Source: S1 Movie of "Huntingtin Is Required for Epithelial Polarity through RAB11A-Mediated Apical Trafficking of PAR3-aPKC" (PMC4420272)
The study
The authors ask what HTT does in epithelial cell polarity, vesicle transport and lumen formation, using mouse mammary gland and 3-D cultures of MCF-10A and MDCK cells.

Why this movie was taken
It is the control for movies of HTT-depleted cysts. MDCK (canine kidney) cells were grown for 4 days in Matrigel, where they form cysts: a single layer of cells around a central lumen. The apical side of each cell faces the lumen; the basal side faces outward. The only signal, in grey, is FM4-64, a lipophilic dye that labels membranes, added to the medium (4 µM) 30 min before imaging. One cyst is shown. Spinning-disk confocal, 60x; stacks of 50 planes (0.6 µm apart in the caption, 1 µm in the methods), described as maximum intensity projections. Stacks were taken every 5 min for 2 h, but this file has only 4 frames, with no printed clock or scale bar, so the time between frames is not known.

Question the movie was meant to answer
Where in the cells of a control cyst is the dye found, and does its distribution change over time?

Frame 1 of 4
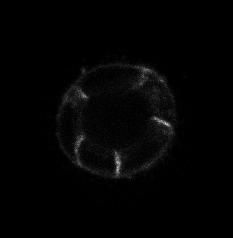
This cyst is a closed epithelium, with one layer of MDCK cells separating Matrigel from a fluid-filled lumen. In such cells, tight junctions at the apical end of each lateral contact seal the space between neighbours and keep apical and basolateral membranes distinct. FM4-64 fluoresces strongly only once inserted in membrane and does not readily flip across it, so dye from the medium should first reach basal and lateral surfaces. Dye reaching the apical side would most likely be endocytosed and carried across by vesicles, the traffic this control provides a baseline for.

Here the cells are already polarized around a single open lumen. FM4-64 outlines the basal surface as a thin, continuous rim and is strongest along about five lateral contacts, where two neighbouring membranes lie together, probably adding their signals. These contacts end at the lumen, whose apical border is barely labelled, with only faint traces beside some cells. That fits an intact junctional barrier and little dye delivered apically so far, though the junctions themselves are unlabelled. Most cytoplasm is dark, with weak haze in a few cells, so any endocytosed pool is small or too dim to resolve. The dark lumen suggests that this view is close to one optical section, so it samples only some of the cells.

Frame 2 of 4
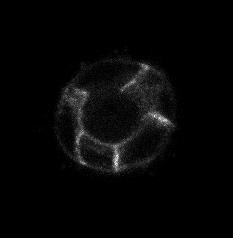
The cells are now accumulating FM4-64 at their apical surface, so dye that entered from the basal side has probably crossed the epithelium. A nearly continuous line borders the lumen along the left and lower cells, joining the inner ends of their lateral contacts, where the first frame showed only traces. The apical border is less distinct in the upper cells. Lateral contacts remain strongest while much of the basal rim is fainter relative to the apical line, so overall brightening alone cannot explain the shift.

The likeliest route is endocytosis of basolateral membrane, then vesicle transport and fusion apically. Haze beneath the apical membrane of a lower cell, and through the upper-right cell, may be dye in endosomes, but no individual carriers are resolved. Leakage through junctions is not excluded: the dark lumen is weak evidence because FM4-64 is dim in water. The upper-right contact now reaches farther inward, so a small change of optical plane may also contribute.

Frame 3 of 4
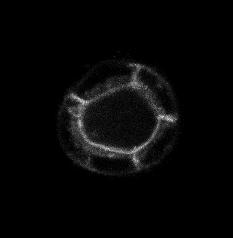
The cells have now loaded FM4-64 onto the whole apical surface: the line around the lumen is closed, including the upper cells where it was indistinct. Loading is uneven. Along the left and lower cells the line matches or exceeds most lateral contacts, but in the upper cells it is only a little over half as bright. The basal rim remains faint, so the dye's distribution has shifted toward the apical pole.

Most cells also show a hazy band just beneath the apical membrane, with a brighter patch in the lower cell. This is probably a pool of subapical endosomes; in polarized MDCK cells, transcytosed receptors pass through subapical Rab11-positive recycling endosomes on the way to the apical membrane (PMC4873671). The pool strengthens the case for transcytosis, but dye leaking into the lumen and re-endocytosed apically could look similar. The dark areas basal to it are probably nuclei, which exclude the dye.

The lumen looks wider and the lateral contacts shorter within an almost unchanged outer outline. Because several contacts have also shifted, and the lower-left one has faded, cyst rotation or a different optical plane could explain this as well as lumen expansion.

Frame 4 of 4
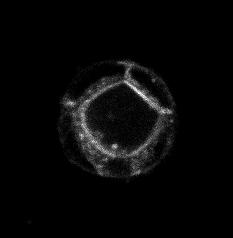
The cells keep FM4-64 concentrated at the apical pole while their internal pool grows. The apical line stays closed and is now brightest along the upper-right cell. Among the lateral contacts, the bottom one has dimmed clearly and the left one has lost brightness near the lumen, but the others change little. The subapical haze is brighter overall, and broader and grainier in the left and lower cells, with a few brighter spots, probably clustered endosomes. Two hazy strips also reach the basal side beside a dark, probable nucleus in the bottom cell. They lie where that cell's lateral contacts should be, so they may be contacts cut obliquely as much as cytoplasmic dye. Across the movie, apical membrane and nearby cytoplasm have gained label while the lateral contacts as a group were not drained below their starting level. Basal-to-apical transcytosis with continued dye supply would do this, although no carrier is followed across a cell.

A new spot, about one-twentieth of the cyst's diameter, lies in the lumen beside the lower apical surface, and a fainter haze lies luminal to the lower-left border. Shed membrane, an apical protrusion or obliquely cut apical membrane could produce them; one frame cannot distinguish these.

The upper, right and left contacts have shifted about 7-8° in the same direction, but the bottom contact has hardly moved. The cyst may be turning slowly, but not as a rigid whole within one plane, so tilt or a change of plane is as likely. The lumen has changed shape without enlarging further, so any expansion has not continued.

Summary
The MDCK cells form one polarized layer around a lumen. FM4-64 inserts into membrane exposed to the medium, and vesicle traffic can then redistribute it. The interval between frames is unknown, so events can only be timed by frame.

In frame 1 the cells carry dye on lateral contacts and more weakly on the basal rim, with almost none on the apical surface. By frame 2 the left and lower cells show an apical line. In frame 3 that line closes around the lumen, still dimmer in the upper cells, with haze beneath it that is probably subapical endosomes. In frame 4 the apical label is stronger again and the internal pool is broader and grainier. The bottom lateral contact is dimmer, but the lateral contacts as a group are no weaker than at the start.

The simplest account is endocytosis of basolateral membrane followed by transcytosis to the apical surface. Leakage through junctions and re-endocytosis from the lumen remain possible. The contacts also shift around the cyst, so later frames may sample different parts of the cells.

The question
The movie clearly answers whether the distribution changes, and only partly how. The dye begins mainly on lateral contacts, with a weaker basal rim (frame 1). It then appears along part of the apical surface (frame 2), and finally surrounds the lumen with a subapical pool (frames 3 and 4). Apical signal is about 0.6 times the basal signal in frame 1, then about 2, 5 and 6 times; relative to the lateral contacts it rises from about one-sixth to slightly above them. The basal rim itself changes little, so general brightening is not enough to explain the shift.

No vesicle is followed across a cell, the junctions are unlabelled, and the lumen's darkness does not exclude free dye. In the study's other movies, a DMSO control cyst shows the same order of labelling, whereas a nocodazole-treated cyst ends with broad cytoplasmic haze and no sharp apical line. That favours microtubule-dependent traffic over leakage, though it is one cyst of each. Movement of the cyst through the optical plane may exaggerate some differences. This is one cyst and four frames, so rate and variability cannot be judged.

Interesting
1. The cyst may rotate. Between frames 1 and 2 the contacts hold their angles to within about 5°. From frame 2 to 4 the four clearest shift counterclockwise by about 12–24°, while the outer outline stays in place; the lower-left one is too faint to place well. Three of these four advance in both steps, but the bottom one moves about 22° in one step and then stops. This could be coordinated migration against the matrix, or a tilted or changing plane. Confidence is low to moderate. Tracking labelled nuclei in 3-D, with and without actin or integrin inhibition, would test it.

2. A bright spot lies in the lumen beside the lower apical surface in frame 4, with a fainter haze luminal to the lower-left border. The spot could be a shed vesicle, an apical protrusion or a primary cilium seen in section; the haze may be apical membrane cut obliquely. Confidence in any identity is low. Faster z-stacks with ciliary and apical membrane markers would separate these.

3. The upper-right cell's apical border is straight and bright in frame 4, meeting its neighbour at a sharp corner, while the lower apical surface curves smoothly. Cells may differ in apical tension. Confidence is low to moderate, because the section plane also affects shape. Imaging myosin II and laser-cutting individual apical borders would test it.

